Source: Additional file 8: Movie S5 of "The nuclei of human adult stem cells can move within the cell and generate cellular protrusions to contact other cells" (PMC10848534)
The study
The authors culture human bone marrow-derived mesenchymal stem cells (hBM-MSCs) from healthy donors, place them in neural induction medium (retinoic acid and dibutyryl cAMP), and use live imaging and confocal microscopy to study nuclear shape and position during neural-like differentiation.

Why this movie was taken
It belongs to a set of three following single cells with differently shaped nuclei; this one is for the class the authors call "tailed". Cells were electroporated with histone H2B-eGFP, so green reports chromatin, and only transfected cells have green nuclei. Grey is transmitted light (phase contrast), overlaid in one panel. White arrows, added by the authors, mark projections of the cell body. Cells are on a gridded culture dish. Widefield, 40X objective, one image every 10 min, within the first 70 h after induction medium was added; no clock or scale bar is visible in the frames seen, and some frames are repeated.

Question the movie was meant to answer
Over time, how do the nucleus, the cell body and its projections behave relative to one another?

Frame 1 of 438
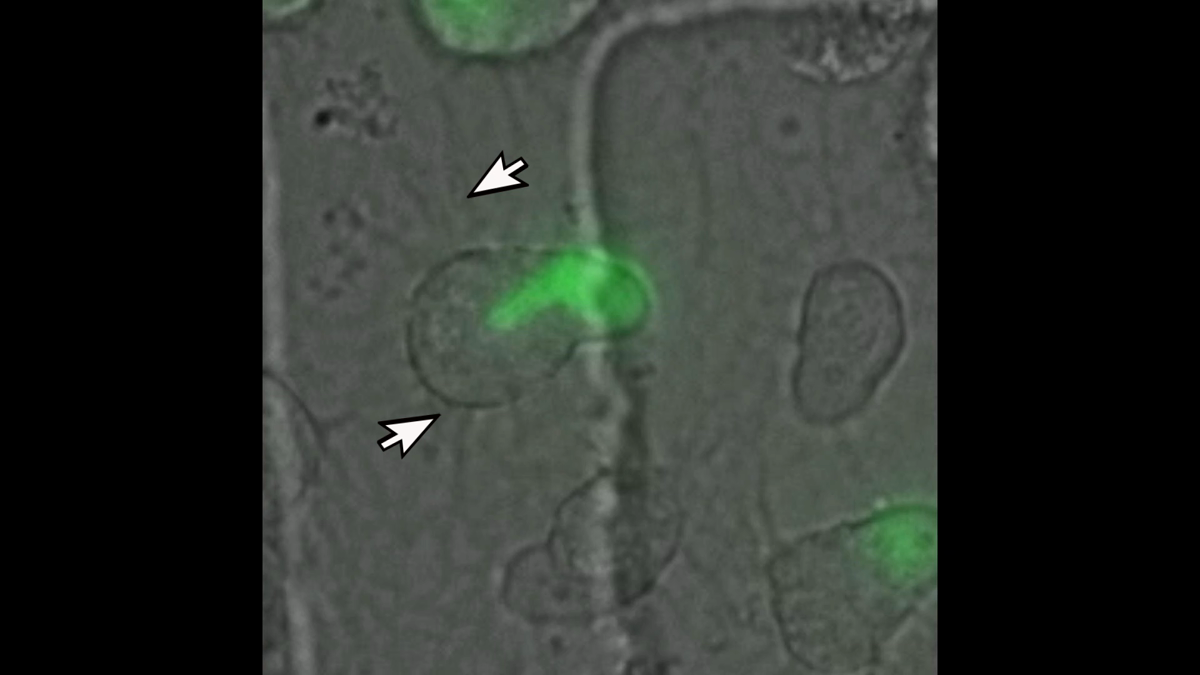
These are human bone marrow mesenchymal stem cells, which in ordinary culture are usually flat and spread, with an oval nucleus held in place by actin, microtubules and intermediate filaments coupled to its envelope. Lamins and chromatin resist deformation, so nuclear shape reflects the balance between nuclear stiffness and cytoskeletal force. In the induction medium, retinoic acid acts through nuclear receptors and dibutyryl cAMP activates cAMP signalling. In other cells, raised cAMP commonly weakens RhoA-driven contractility and lets the cell body retract. The experiment asks how nucleus, body and projections move relative to one another as this remodelling proceeds.

The central cell is already compact and smooth-edged, and several neighbours are similarly rounded, so the change is not unique to the transfected cell. H2B-eGFP shows its chromatin pushed to one end: a rounded head fills the smaller lobe, and a tapering tail reaches back into the larger, chromatin-poor cytoplasm. Cytoskeletal pulling or squeezing through the narrowed part of the body could produce this shape, but one frame cannot separate them. The grid line crossing here may alter the apparent brightness of the head. The arrows mark projection sites beside the cytoplasmic lobe, on the side away from the nuclear head, although any processes there are barely resolved.

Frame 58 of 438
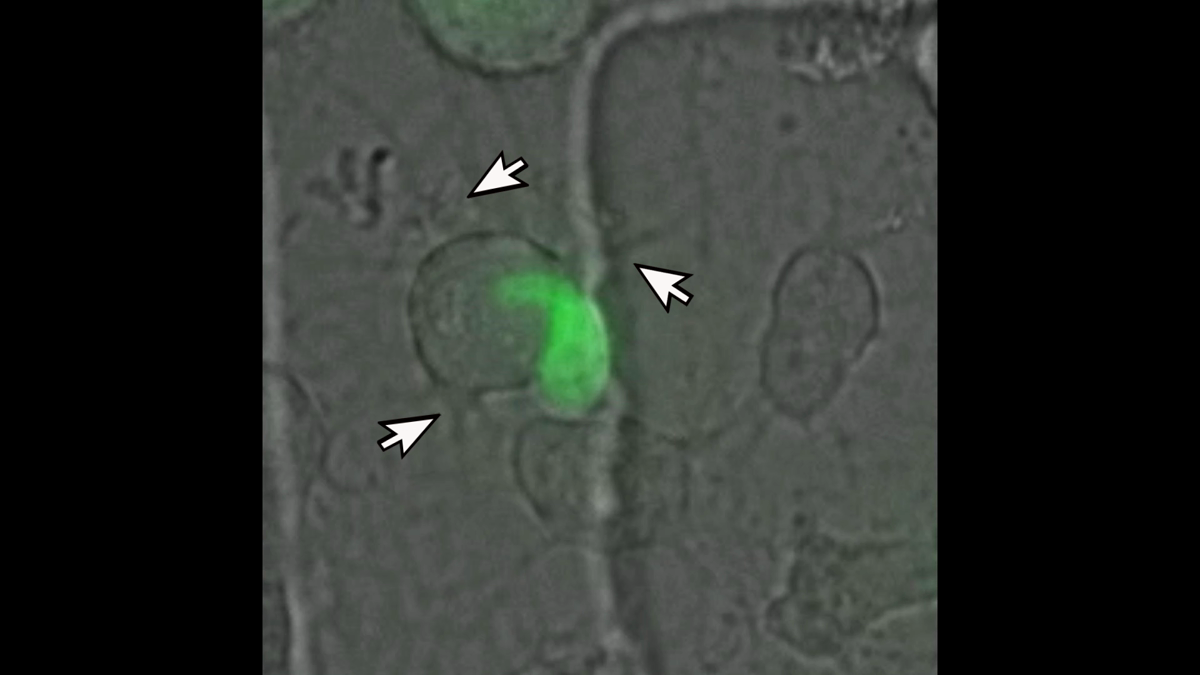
The nucleus is moving within a cell body that largely stays put. Its chromatin-rich head swings around the cell margin, first gradually and then in a larger late step, until it points toward the neighbouring cell below. This takes about 1.5 h and turns the nucleus's long axis by about 70°. The surface bulge travels with the head, so nucleus and cortex deform together, while the tail still reaches into the cytoplasm and the whole nucleus bends into a hook.

The tail persists in the broad part of the body as the bulge moves, which argues against a fixed narrow neck alone shaping it. Probably microtubule motors or actin flows coupled to the envelope turn the head, but a shifting cortex could also carry it. H2B-eGFP looks more even now that the head is largely clear of the grid line.

A third arrow now marks a faint projection site on the nuclear side, so projections are not confined to the opposite side, as the first note suggested. A thin process rises toward the upper arrow and the lower edge briefly draws out to a corner. Both stay at their sites while the nucleus turns, so rotation of the whole cell is unlikely, and neither clearly leads the turn.

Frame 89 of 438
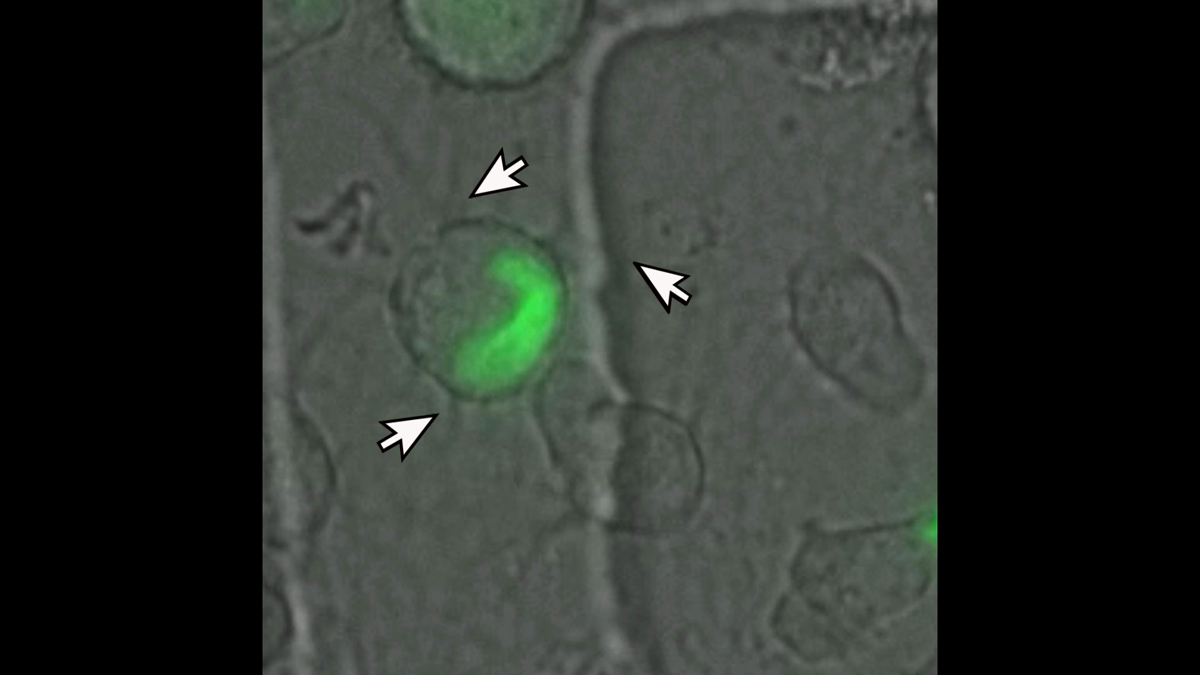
The cell takes the nuclear bulge back into its body and rounds up, while the nucleus stays bent and keeps turning inside. Over about 50 min, the pouch around the chromatin-rich head flattens, quickly at first and then gradually, leaving a nearly circular outline. The head continues along the margin in the same direction, past the neighbouring cell toward the lower arrowed projection site.

The nucleus's convex side now follows the cortex, its tail is shorter and head and tail differ less in width, although tilt could contribute. Nuclear bending therefore does not need an outward bulge, which qualifies the earlier view that nucleus and cortex deform together. Probably cortical tension rounds the body while cytoskeletal forces, or organelles packed into the granular cytoplasm on the concave side, keep the nucleus curved and peripheral. Rotation of the whole cell contents could also move it.

Fine processes remain faint around the body, and none clearly lengthens ahead of the turning head.

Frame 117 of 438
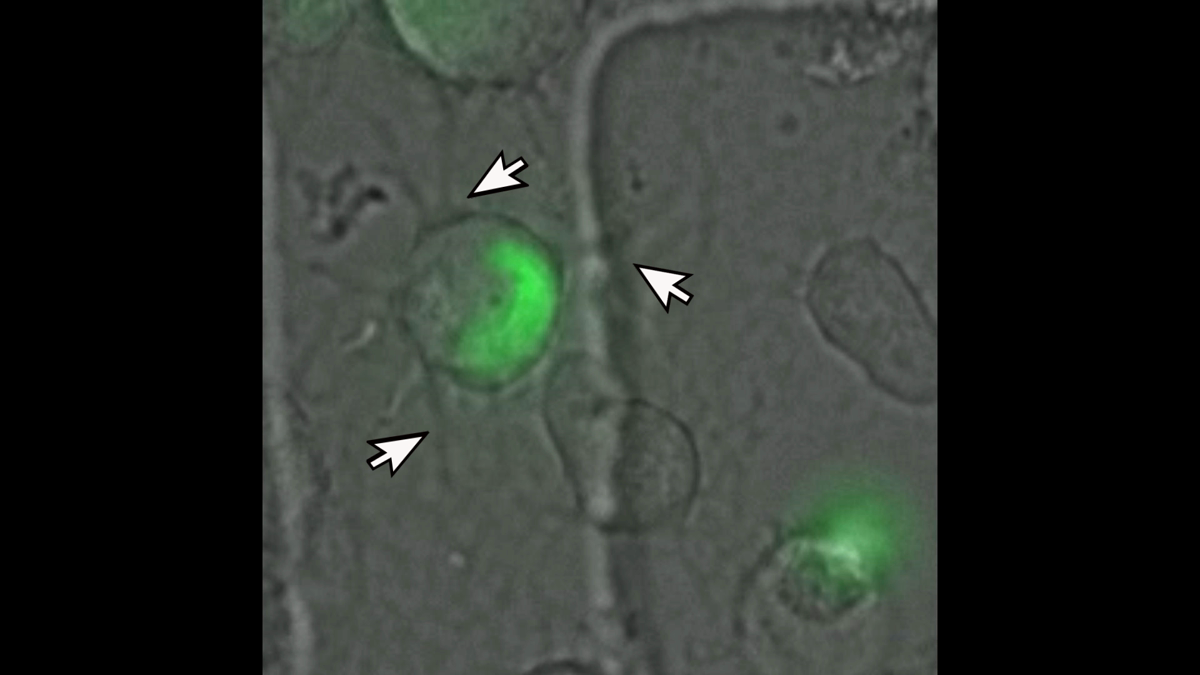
The nucleus goes on reshaping inside a body that stays round, but its turn around the margin stops being one-way. Over about 40 min, the chromatin-rich head swings roughly 25° farther, the nucleus elongating as the body becomes slightly oval. The head then swings back by more than that and broadens, leaving a crescent with a narrower tail still hugging the cortex. This qualifies the earlier picture of steady travel: the nucleus appears to rock within tens of minutes, probably under competing microtubule and actin forces, although tilt could account for some of the widening. A small H2B-poor spot near the concave edge is also dark in transmitted light. It could be a nucleolus, or a cytoplasmic granule pressed against or lying over the nucleus.

Fine processes and membrane edges become clearer around the body, including on the side opposite the nucleus, and the lower arrow has moved outward, consistent with modest projection growth there. The nucleus does not move toward them, so projection and nuclear movement look uncoupled here.

Across the grid line, the labelled neighbour rounds up late in the interval and its nucleus blurs, as if the cell were loosening from the dish.

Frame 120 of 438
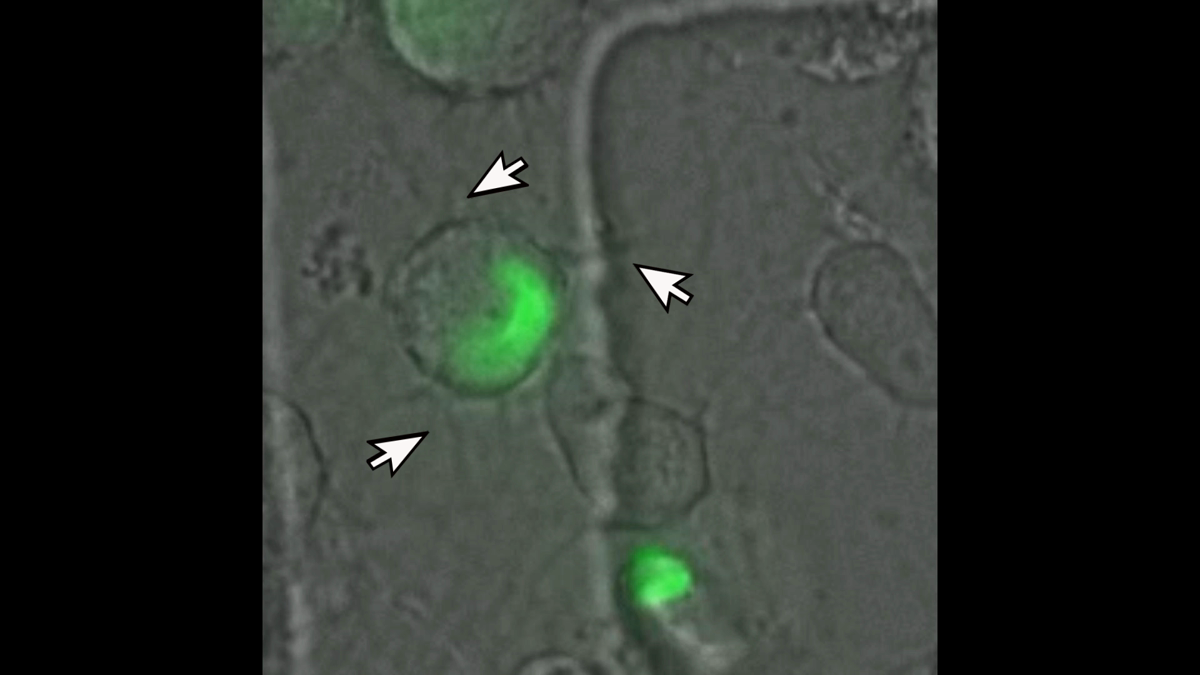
The tailed nucleus keeps its crescent shape while a neighbour remodels, so its bend outlasts small changes in its surroundings. In one 10-min imaging step, its convex side stays against the cortex and its concave side deepens slightly. The small H2B-poor spot, again dark in transmitted light, now lies closer to that inner edge, which fits a granule or indentation at the concave side better than a nucleolus. Probably cytoskeleton or organelles there keep pressing, though slight tilt could look similar. The body stays round, and the fine processes below it fade as short ones show nearer the grid line, without the nucleus following.

The unlabelled neighbour below turns from rounded to angular and puts out a short spike at one corner, consistent with new adhesions and local actin tension. A compact H2B-positive nucleus now lies just beneath it, where none was before, and the labelled neighbour that had rounded up is gone from its place. If these are the same cell, it moved over a cell diameter in 10 min, fast for crawling, so a detached or loosely attached, perhaps dying, cell drifting past is likelier.

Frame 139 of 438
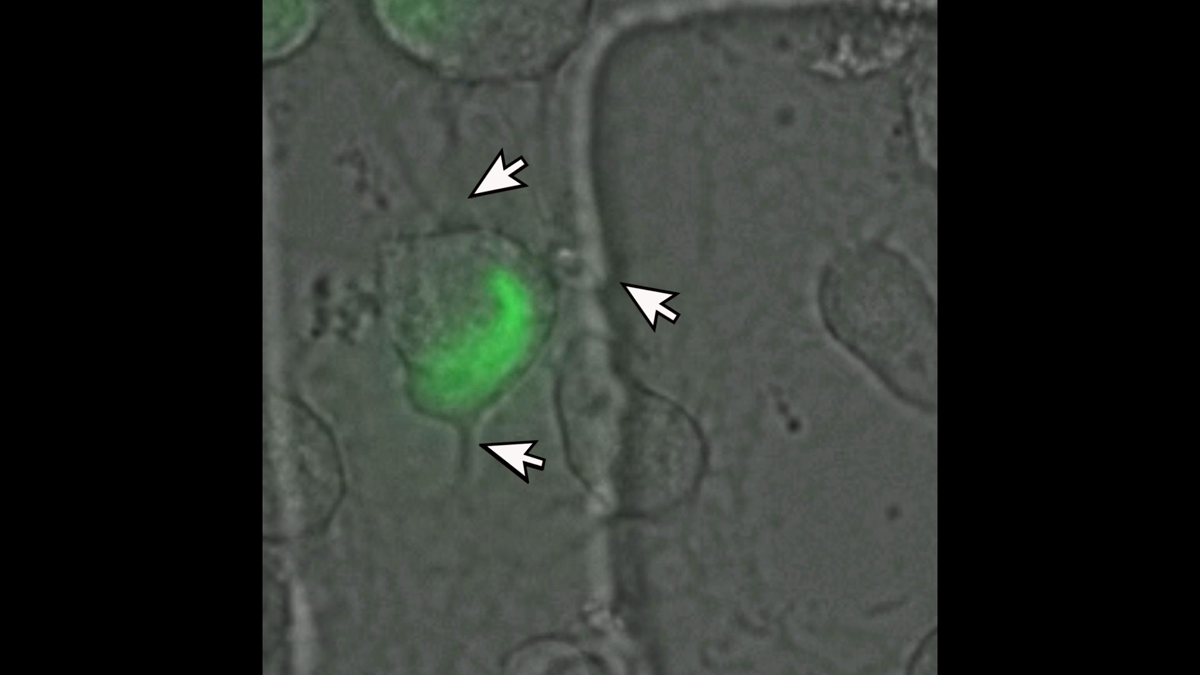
The cell breaks its round shape and sends out a distinct process beside its nuclear head, over about 30 min. The body stays round at first; then, in one 10-min step, the chromatin-rich head shifts toward the lower pole, the cortex bulges around it, and a thin stalk appears just beyond. The stalk's base then widens into a cone while the head barely moves, and a corner forms on the opposite side of the body. Probably actin builds the process and microtubules may later enter it, but neither is labelled.

Nucleus and projection now align, qualifying the earlier view that they are uncoupled, although their near-simultaneous appearance cannot show which leads. The crescent lengthens and its inner notch becomes shallower; H2B-eGFP dims, possibly from chromatin spreading, focus or bleaching.

The compact labelled cell leaves abruptly, supporting a loosely attached drifter. The angular neighbour loses its spike and rounds again, so that projection was transient.

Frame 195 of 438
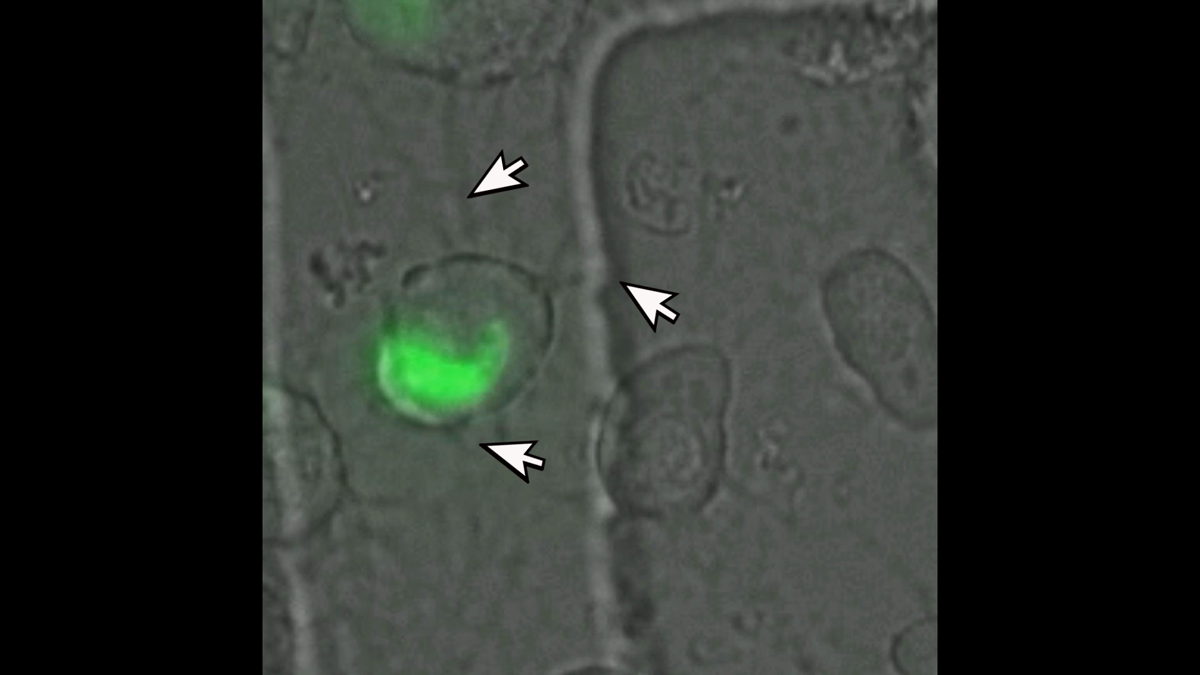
The cell loses from view the stalk beside its nuclear head, but the nucleus keeps moving. Within a single 10-min step the stalk's cone is gone and the head occupies a smooth bulge there, though faint strands persist below that site. Over the full 1.5 h, the head creeps past the old stalk site to the opposite flank while the tail tip holds its place for about the first hour. Only in the last 20 min does the tail draw down after it. The nucleus has then turned by about 50° as well as folding into a U. The earlier alignment of nucleus and projection was temporary, so this process does not anchor the nucleus. Probably motors or cortical flow pull on the head while the tail is held or blocked by packed cytoplasm.

The bulge is later absorbed into a rounder body. H2B-eGFP brightens late, mostly in the head, as a bright rim appears there; the head probably rises or tilts into focus, though chromatin compaction is possible. The dark H2B-poor spot persists beside the inner edge of the tail, so a granule there remains as likely as a nucleolus. The unlabelled neighbour also reshapes, shifting across the grid line.

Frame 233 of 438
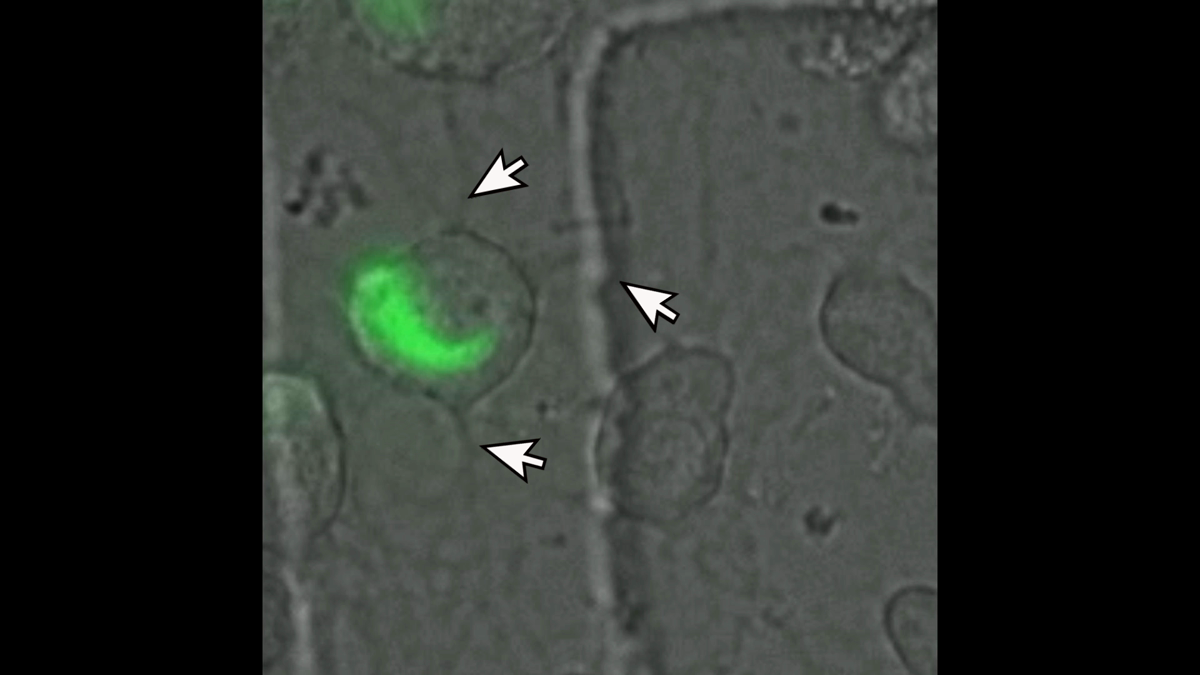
The cell swings the chromatin-rich head farther along its margin, away from the lower projection site, but by rocking rather than steady travel. Over about 1 h, the head first climbs the flank as the U opens, then drops back into a compact fold, then advances again beyond its earlier position. The tail moves much less, so the nucleus unfolds from a U into a longer, shallower crescent. That reversible bending suggests a deformable nucleus under fluctuating forces, probably from motors or cortical flow, although tilt could exaggerate the fold.

The dark spot at the nucleus's inner edge keeps nearly the same place in the cell as the chromatin moves off it, and ends in H2B-poor cytoplasm inside the crescent. It is therefore a cytoplasmic granule, not a nucleolus, and its stillness argues against rotation of the whole cell contents.

Meanwhile the body loses its lower roundness and draws into a point continuous with a thin process toward the lower arrow, close to the tail and opposite the head's travel. A corner toward the grid line sharpens mid-interval, where a fine strand bridges to the line, and then flattens. Projections therefore persist without the head facing them, which strengthens the case for loose coupling. The neighbour across the grid line becomes angular again, so shape cycling is not confined to this cell.

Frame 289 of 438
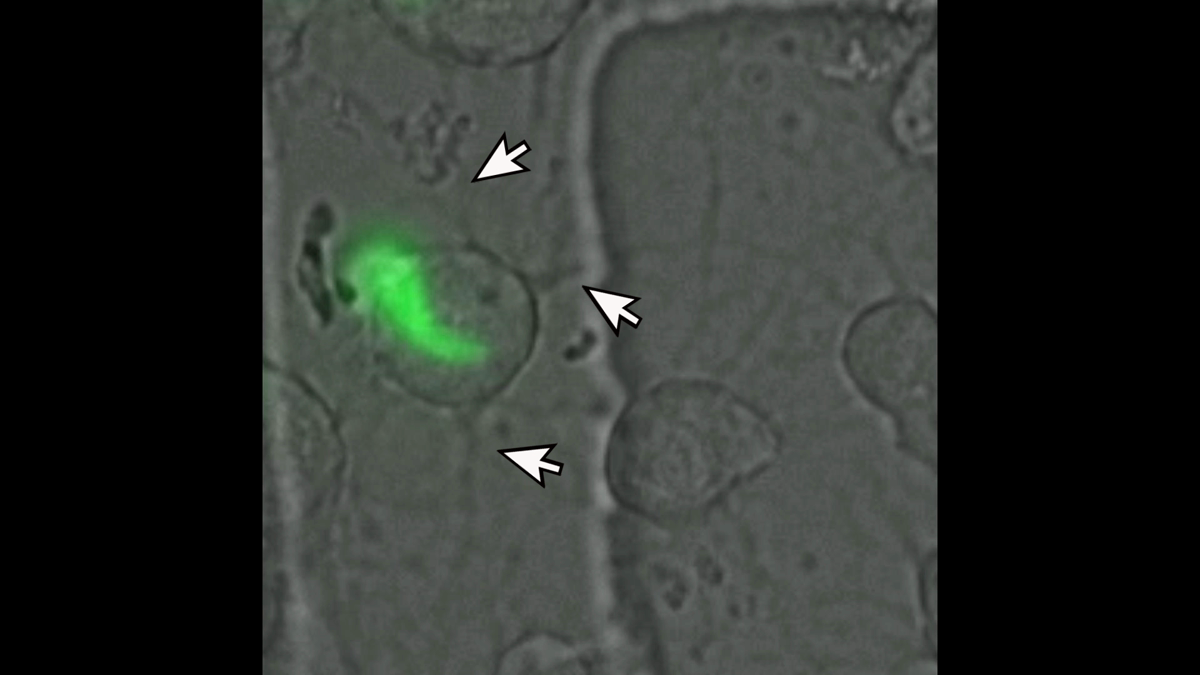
The cell keeps its projections at the same sites while its nucleus rocks with little net gain, over about 1.5 h. The point toward the lower arrow is absorbed first and the body rounds, leaving a fine process there. The strand on the flank facing the grid line, opposite the head, fades and returns, and is clearest at the end. The head turns neither toward it nor away to any lasting degree, further evidence of loose coupling.

The nucleus swings on by roughly 35°, holds for about half an hour, falls back by nearly as much and partly recovers, ending close to where it began. Its convex side separates from the lower cortex, leaving a band of cytoplasm, so contact with the cortex is not needed to hold the bend. The crescent tightens late, then straightens as the head pushes out beyond the round body, renewing the earlier bulge. Probably fluctuating cytoskeletal forces act mainly at the head. The dark cytoplasmic granule in the crescent's cup stays nearly still through this rocking before a late shift in the head's direction, which argues against sustained rotation of the whole contents.

The neighbour across the grid line smooths, then tapers to a corner.

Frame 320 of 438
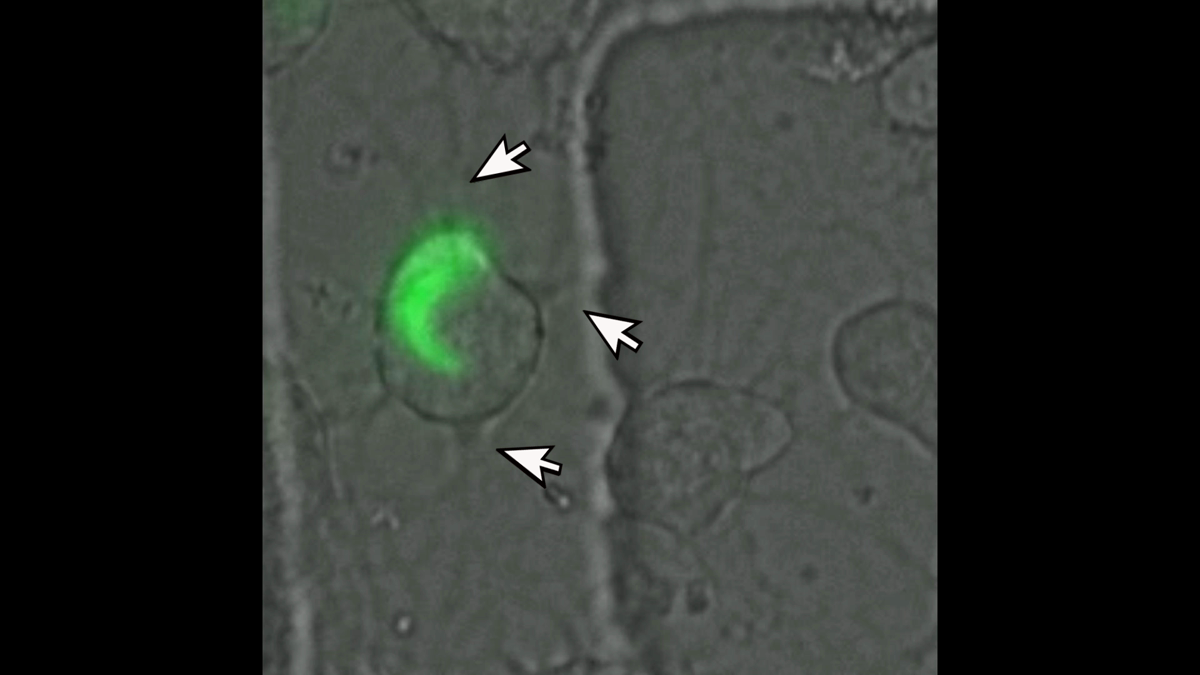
The cell carries its chromatin-rich head farther around the margin, in the same overall direction as before, and the tail now follows. Over about 50 min, the head swings first and the tail then shifts a little while the body stays round. The nucleus falls back briefly, then in the last 20 min the head sweeps on toward the upper side and the tail shifts the same way. The late step is therefore closer to rotation of the whole crescent than to flexing alone. The outward bulge travels with the head, and the convex side presses against the flank cortex again.

Probably motors or cortical flow pull the head, and tension through the stiff lamina and chromatin then drags the tail. The cytoplasmic granule holds its place during the first swing, arguing against rotation of the whole contents then, but it is later lost from view, leaving this untested for the second.

The flank process facing the grid line becomes fainter, and a short stalk becomes clearer at the lower pole. The head moves toward neither; it now points toward the upper arrow, where no process is clearly resolved. The neighbour across the grid line blunts, then extends a rounded lobe.

